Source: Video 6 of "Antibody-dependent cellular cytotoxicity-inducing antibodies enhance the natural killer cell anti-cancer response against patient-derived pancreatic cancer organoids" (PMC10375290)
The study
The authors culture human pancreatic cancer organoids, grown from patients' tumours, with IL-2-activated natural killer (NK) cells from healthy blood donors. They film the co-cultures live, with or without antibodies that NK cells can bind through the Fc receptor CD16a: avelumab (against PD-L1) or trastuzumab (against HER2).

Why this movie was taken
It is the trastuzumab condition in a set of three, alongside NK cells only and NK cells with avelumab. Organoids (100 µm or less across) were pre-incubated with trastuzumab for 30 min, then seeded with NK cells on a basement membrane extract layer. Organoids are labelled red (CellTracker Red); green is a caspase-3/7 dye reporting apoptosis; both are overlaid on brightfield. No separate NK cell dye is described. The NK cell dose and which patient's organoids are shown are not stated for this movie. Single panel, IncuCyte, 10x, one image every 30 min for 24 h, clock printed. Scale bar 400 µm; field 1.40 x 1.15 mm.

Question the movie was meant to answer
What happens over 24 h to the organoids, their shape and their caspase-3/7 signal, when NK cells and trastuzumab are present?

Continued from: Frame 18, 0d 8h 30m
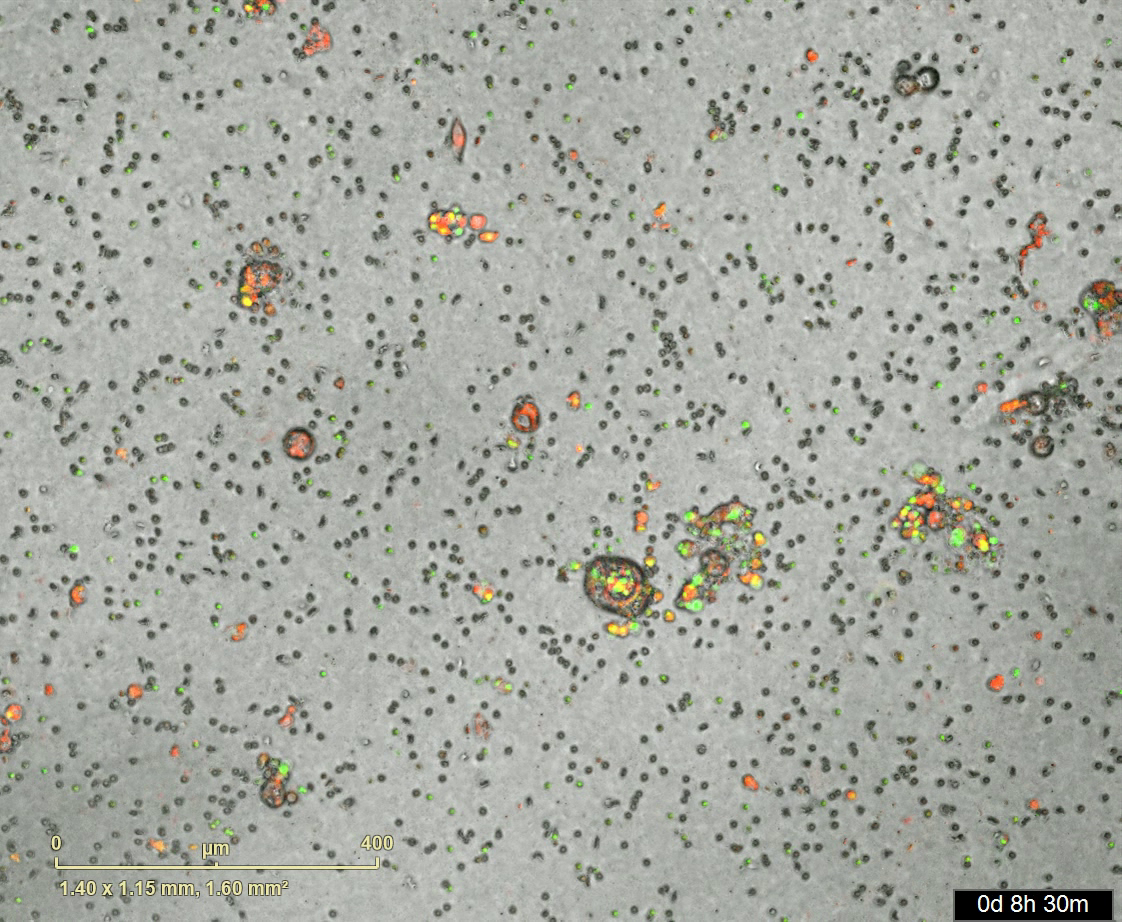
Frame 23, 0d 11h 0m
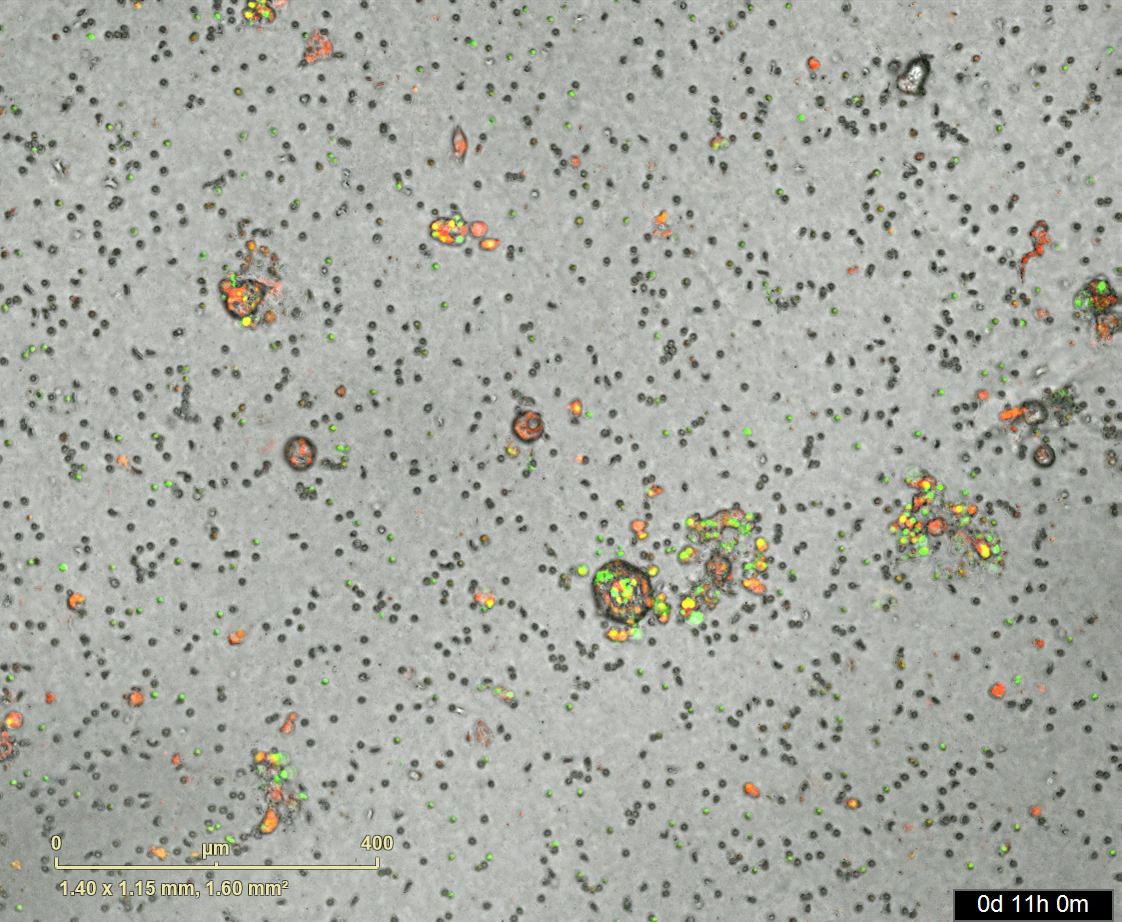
The apoptotic organoids are now breaking up into separate cells and debris, with the clearest new collapse in the lower left organoid. It stretches by 9h 30m, becomes a loose column of rounded cells by 10h, and ends as scattered tracker-labelled and caspase-3/7-positive cells in granular debris. Its epithelium has probably lost cell-cell adhesion, as in the touching pair, whose heap also becomes looser and more granular. The upper left remnant spreads into a labelled clump with a debris trail and gains caspase-positive cells at its margin.

The largest cyst fails more slowly: its dark outline persists around caspase-positive contents, and positive cells gather at its edge, so a residual wall or matrix may still hold dying cells in. The right-edge cyst keeps its caspase-positive flank.

Both mid-field cysts remain closed without clear wall apoptosis, despite NK-sized cells nearby. One rounds up again, so its oval shape was not the start of collapse. Low HER2 or few productive contacts could explain their survival, but neither is measured here.

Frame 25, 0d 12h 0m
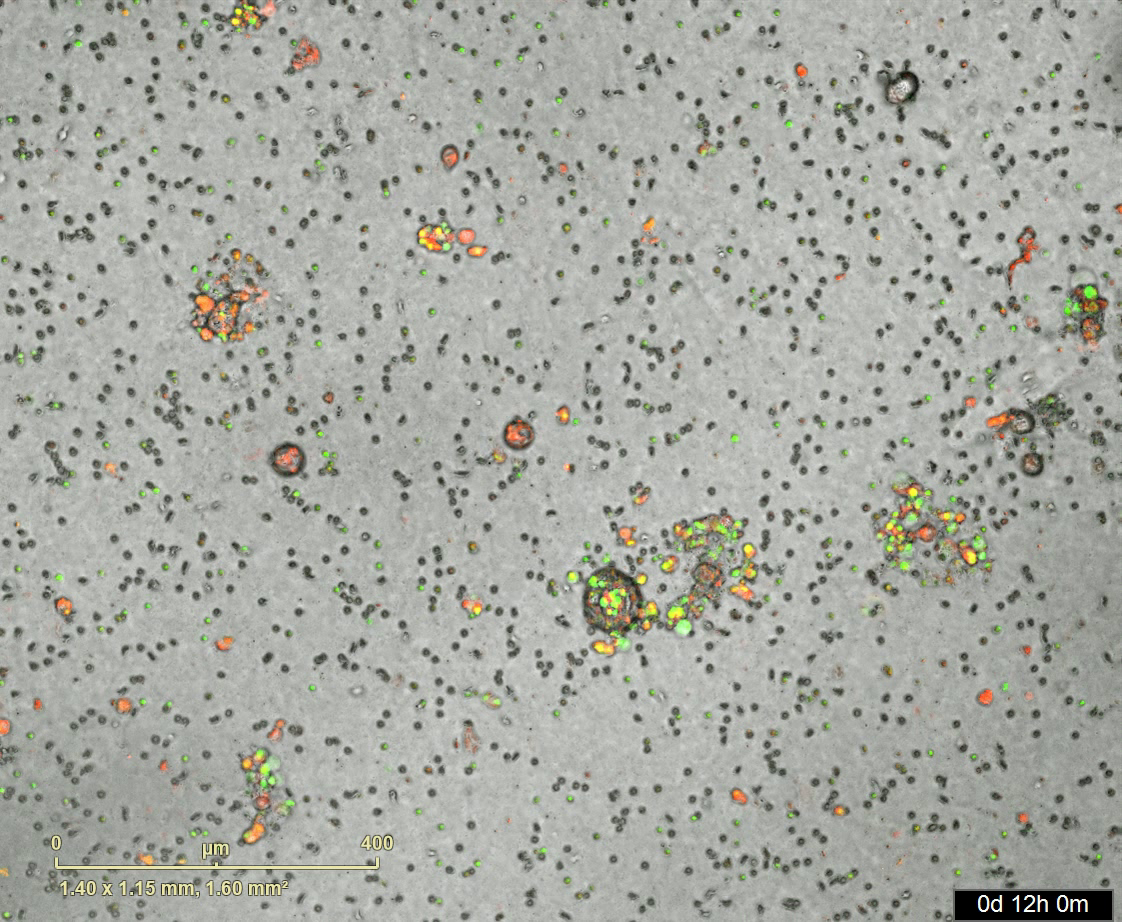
The clearest new change is in the upper left remnant, where the last compact epithelium is separating. At 11h it is still one dense core; by 11h 30m a labelled lobe and an arm pull out from it, and by 12h rounded labelled cells surround a paler, vesicle-like centre. Weakening adhesion would do this. Few of the exposed cells are caspase-3/7-positive, so some may be detached but still living, or dead with their caspase signal already lost; the dye cannot separate these.

Elsewhere the dying epithelium mainly continues to degrade. The touching pair's heap still holds swollen, faintly caspase-positive bodies among granular debris, probably late apoptotic cells with failing membranes, around its caspase-negative core. The largest cyst keeps its dark rim around positive contents.

An elongated labelled cell in the upper field rounds up by 12h without caspase signal, so it could be retracting, injured or preparing to divide. The dark two-lobed organoid at the upper right becomes one compact body by 12h, most simply by its lobes merging. Both mid-field cysts stay closed, but the right one's lumen becomes less distinct and its labelled wall patchier, with small cells attached to its edge.

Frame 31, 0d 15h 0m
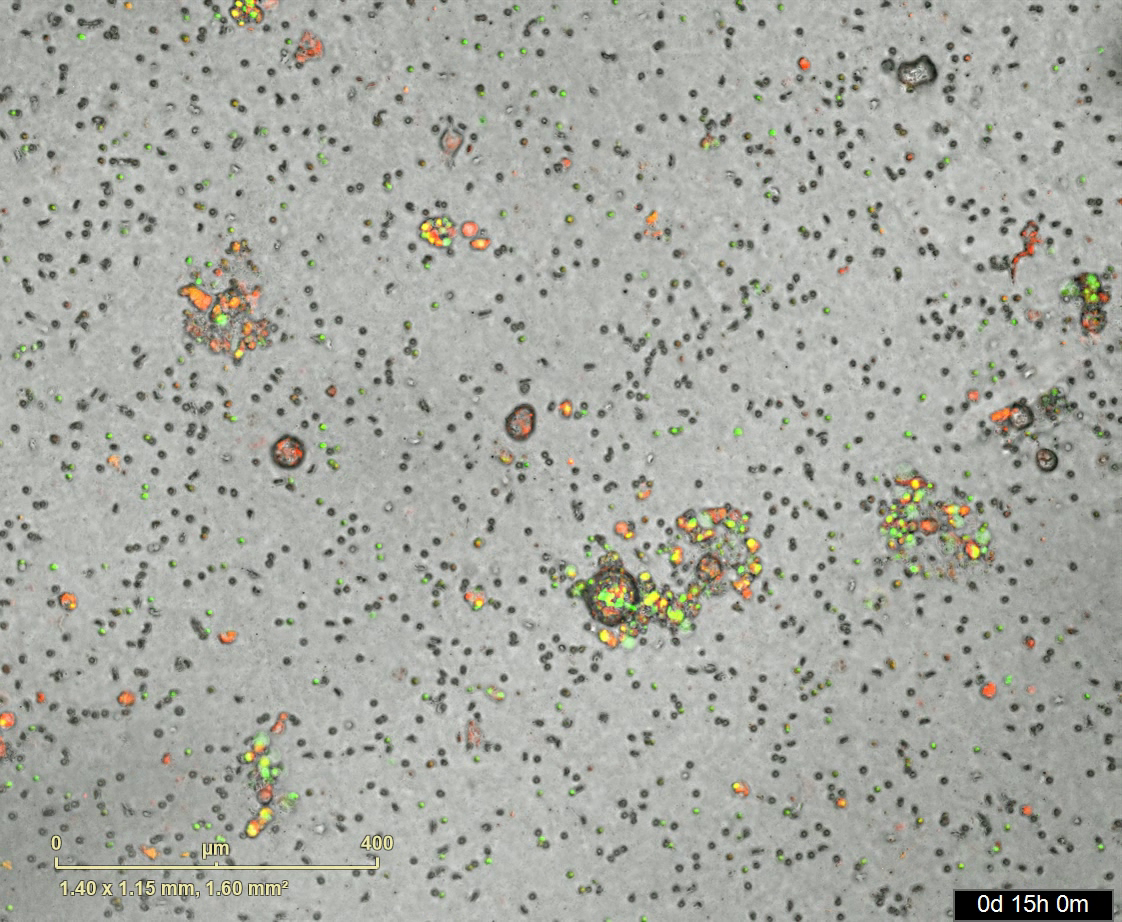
The largest cyst stays enclosed while its epithelium dies. Its rim turns angular at 14h and measures about 70 µm across at 15h, well below its starting 85 µm, but it can still be followed around packed caspase-3/7-positive contents. Positive and NK-sized cells mass on the flank facing the ragged organoid from 14h and hide part of the outline; they could be shed by this cyst or have drifted from that neighbour, so a wall rupture is not shown.

In the upper field, the labelled cell stays rounded at 12h 30m, appears as two touching round bodies at 13h, and is one broad, flat outline again at 13h 30m. This may be a division that did not separate or a large bleb taken back in. It remains caspase-negative, even with NK-sized cells touching it from 14h. NK-sized cells also clump beside the tail of the elongated labelled body near the right edge from 13h 30m, again without caspase signal there.

In the upper left remnant, the central vesicle gives way to a caspase-positive body by 15h, while a labelled patch beside it lengthens and stays negative. The left mid-field cyst remains round. The right one has lost its clear lumen by 13h 30m and turns oval at 15h, after small cells clung to its edge. The dark organoid at the upper right elongates without caspase signal.

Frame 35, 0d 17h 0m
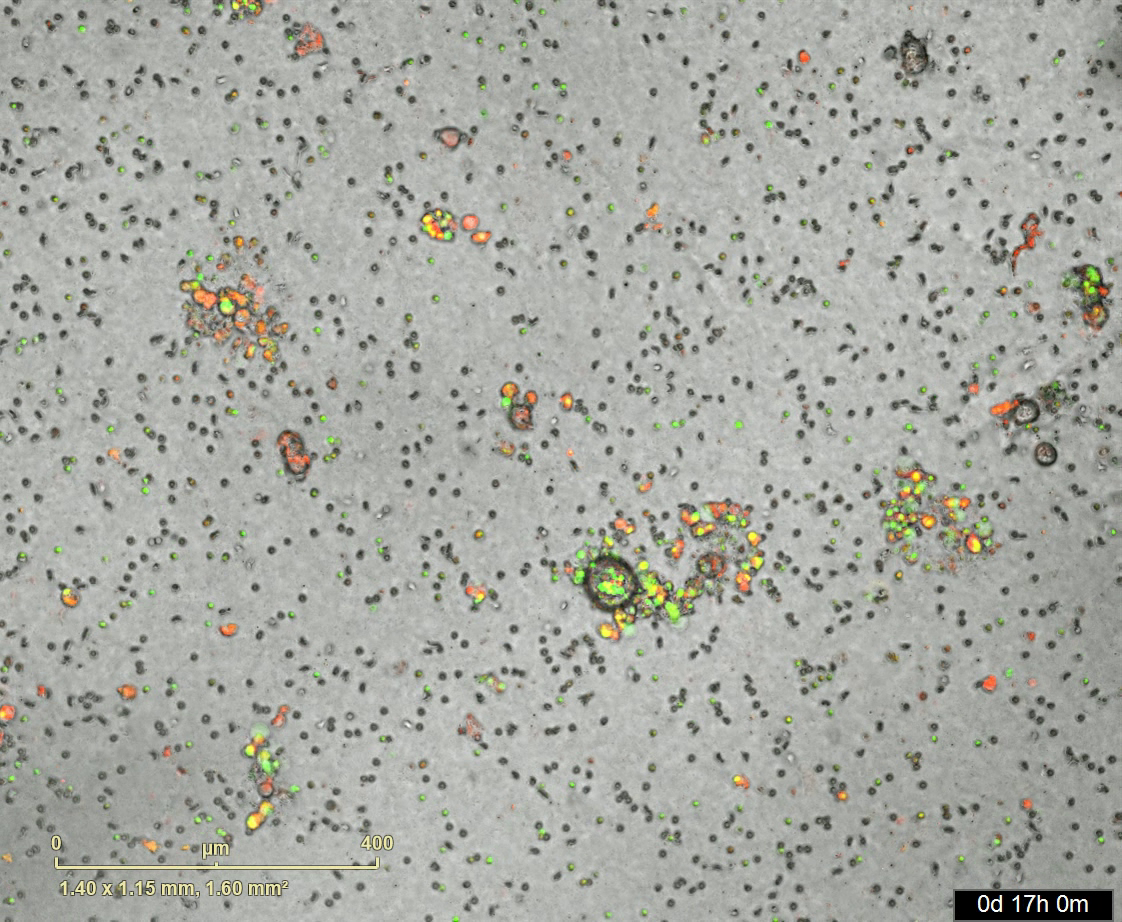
Two late-failing organoids now lose their epithelial architecture: the left mid-field cyst, round until now, and the right one, which had been breached early and resealed. The right one turns from oval to angular by 15h 30m, becomes irregular by 16h, and by 16h 30m has opened into rounded labelled cells around a small remnant. At 17h a caspase-3/7-positive spot sits among them, but most of the cells are negative, so loss of adhesion outruns visible apoptosis. The left cyst stays near 40 µm and almost round until 16h 30m, with one or two NK-sized cells at its edge, then by 17h is an elongated, two-lobed clump about 60 µm long without clear caspase signal. Delayed productive NK contacts could explain both, though spontaneous collapse is possible.

Not every target fails. The small, weakly labelled round cyst next to the organoid at the debris stays closed and caspase-negative, although weak label makes its health uncertain.

Apoptosis also reaches tissue that had held out inside the old heaps: the compact core left by the knobbly organoid, tracker-only for hours, becomes caspase-positive at 15h 30m to 16h. In the upper left remnant, the labelled patch stays in one lobed piece, mostly negative. The dark upper-right organoid stretches and roughens from 16h, with darker material along its flank that cannot be resolved into NK cells. The largest cyst keeps a round, closed rim around caspase-positive contents.

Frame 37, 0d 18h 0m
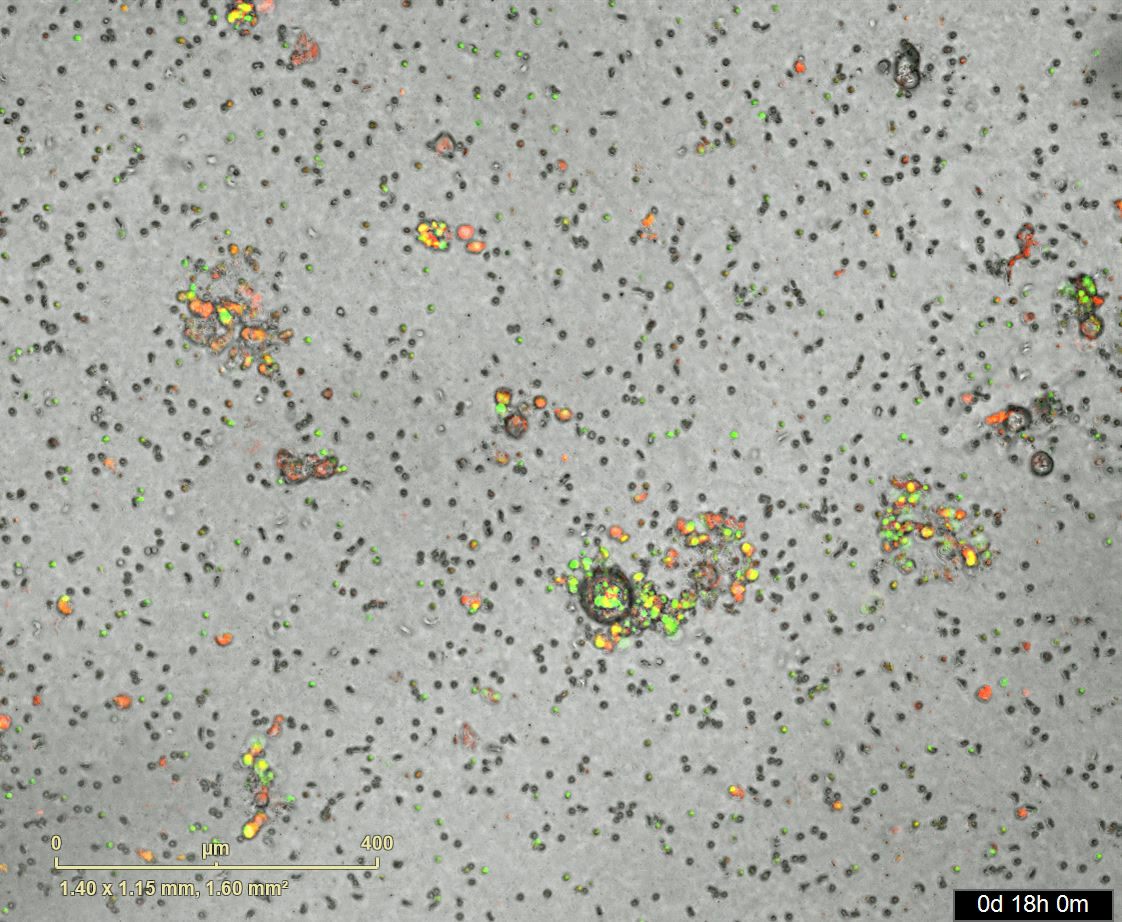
Two remnants of the late-failing epithelium keep coming apart, while the older heaps hardly change. The left mid-field organoid, an upright clump at 17h, lies sideways by 17h 30m and is drawn out into two labelled lobes by 18h, with NK-sized cells along it and caspase-3/7-positive spots at one end. Most of its tumour cells remain negative, so weakening adhesion again seems to precede visible apoptosis, though rolling probably explains part of the first change.

The vesicle-like core of the ragged organoid is still round at 17h 30m, then loses its outline by 18h and becomes granular labelled material without a clear caspase rise. This residual pocket of epithelium has probably ruptured; terminal membrane failure could do this without new caspase activity, but focus may contribute.

The largest cyst keeps its closed rim around caspase-positive contents. The upper-right dark organoid becomes lobed but stays caspase-negative. The labelled upper-field cell rounds and turns angular again, which suggests it is still alive.

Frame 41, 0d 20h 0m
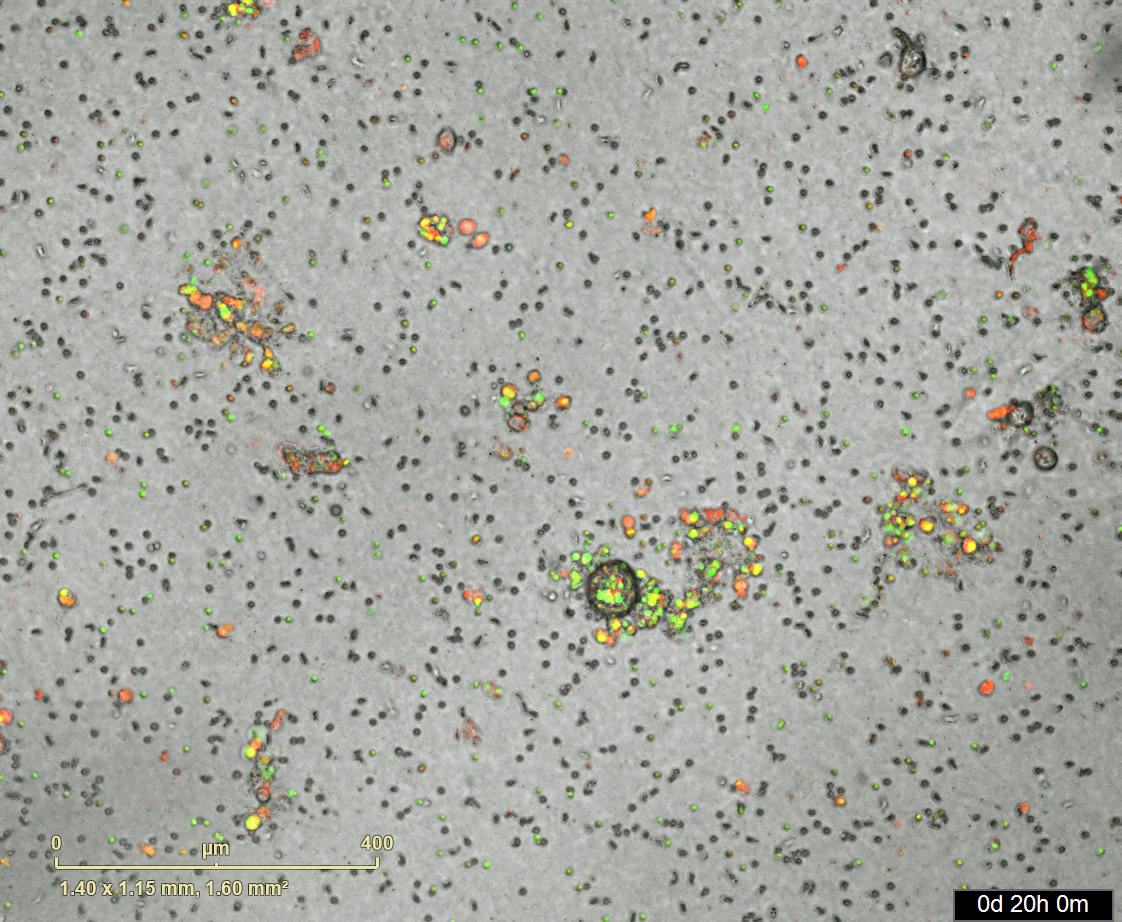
Killing is now mostly in its clean-up phase, but apoptosis is still catching up in tissue that failed late. The residual core of the ragged organoid, still mainly caspase-3/7-negative labelled material at 18h, loosens further and contains several caspase-positive cells or fragments by 20h. Its breakdown therefore probably included delayed apoptosis, although dying cells drifting in from neighbouring debris could add signal. The right mid-field remnant likewise opens into more separate cells, several of them caspase-positive.

The left mid-field organoid stretches rather than splitting: its two lobes join through a granular middle, and from 18h 30m it lies as one strip about 90 µm long, more than twice its diameter as a cyst. Residual adhesion probably holds it together, while its cells may be spreading or pulled along the matrix; caspase signal is still confined to a few spots.

The upper-right dark organoid carries a narrow, stalk-like projection by 20h, without clear caspase signal in its body. The largest cyst retains its rim around positive contents, and the older heaps change little, consistent with few intact targets remaining there.

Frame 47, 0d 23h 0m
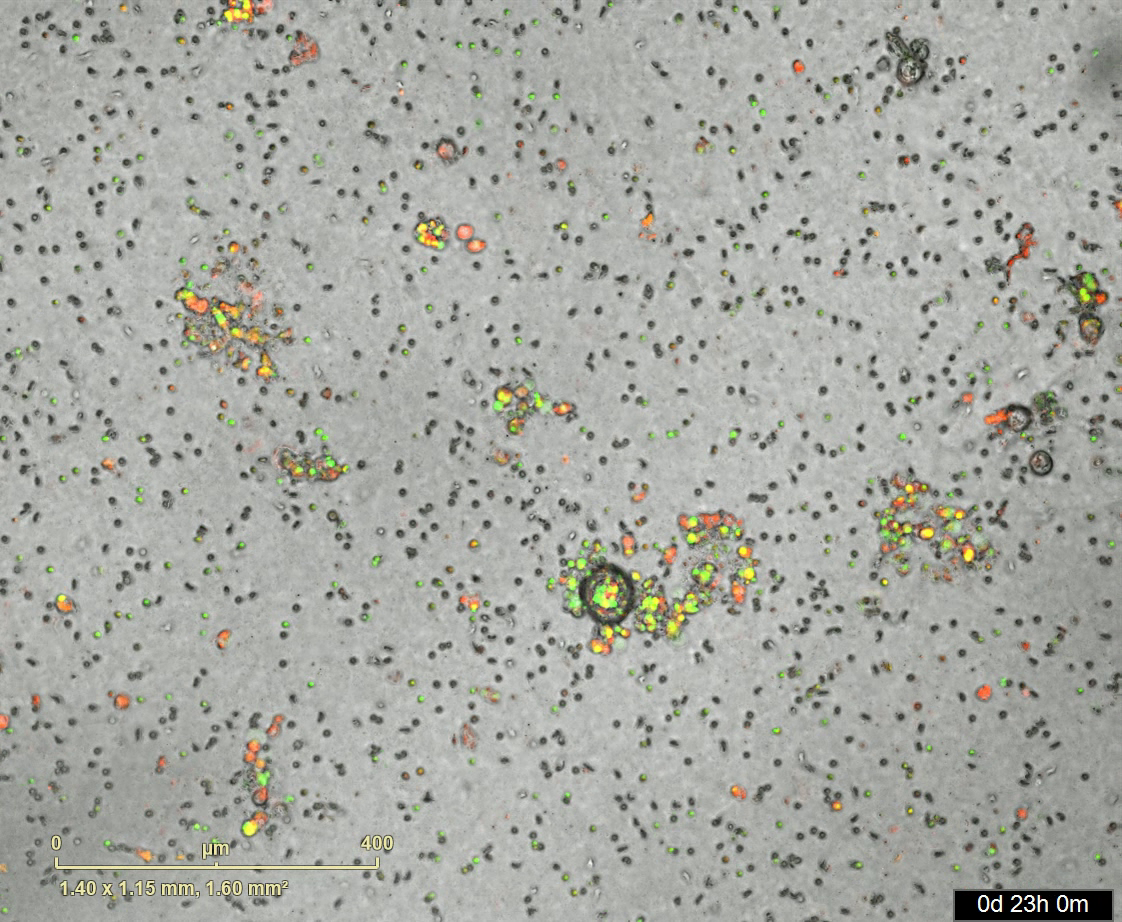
Apoptosis is now catching up in the two mid-field organoids that collapsed late. The left one, still mostly caspase-3/7-negative at 20h, gains positive cells from about 21h and by 23h carries them along much of its length, while it stays a strip about 90 µm long. Caspase signal thus spreads four to six hours after its architecture failed. Because caspase-3 follows granzyme B within minutes in HeLa cells attacked by an NK cell line (PMC6092488), one early granzyme hit is unlikely to explain this lag. Later NK hits, or death after lost adhesion, fit better, although positive NK cells sticking to the strip could add some signal. The separated cells of the right remnant gather into a somewhat tighter group by about 22h 30m, with more of them positive.

The upper-right dark organoid is now a rounded, vesicle-like body with its stalk and attached material. The body lacks clear caspase signal, so damage is possible but apoptosis is not shown. NK-sized cells still clump beside the tail of the elongated labelled body near the right edge, as they have on and off since 13h 30m. It neither gains caspase signal nor changes shape; it may be resistant, poorly recognised, or no longer living.

The largest cyst and older heaps hardly change, consistent with killing there being largely complete.

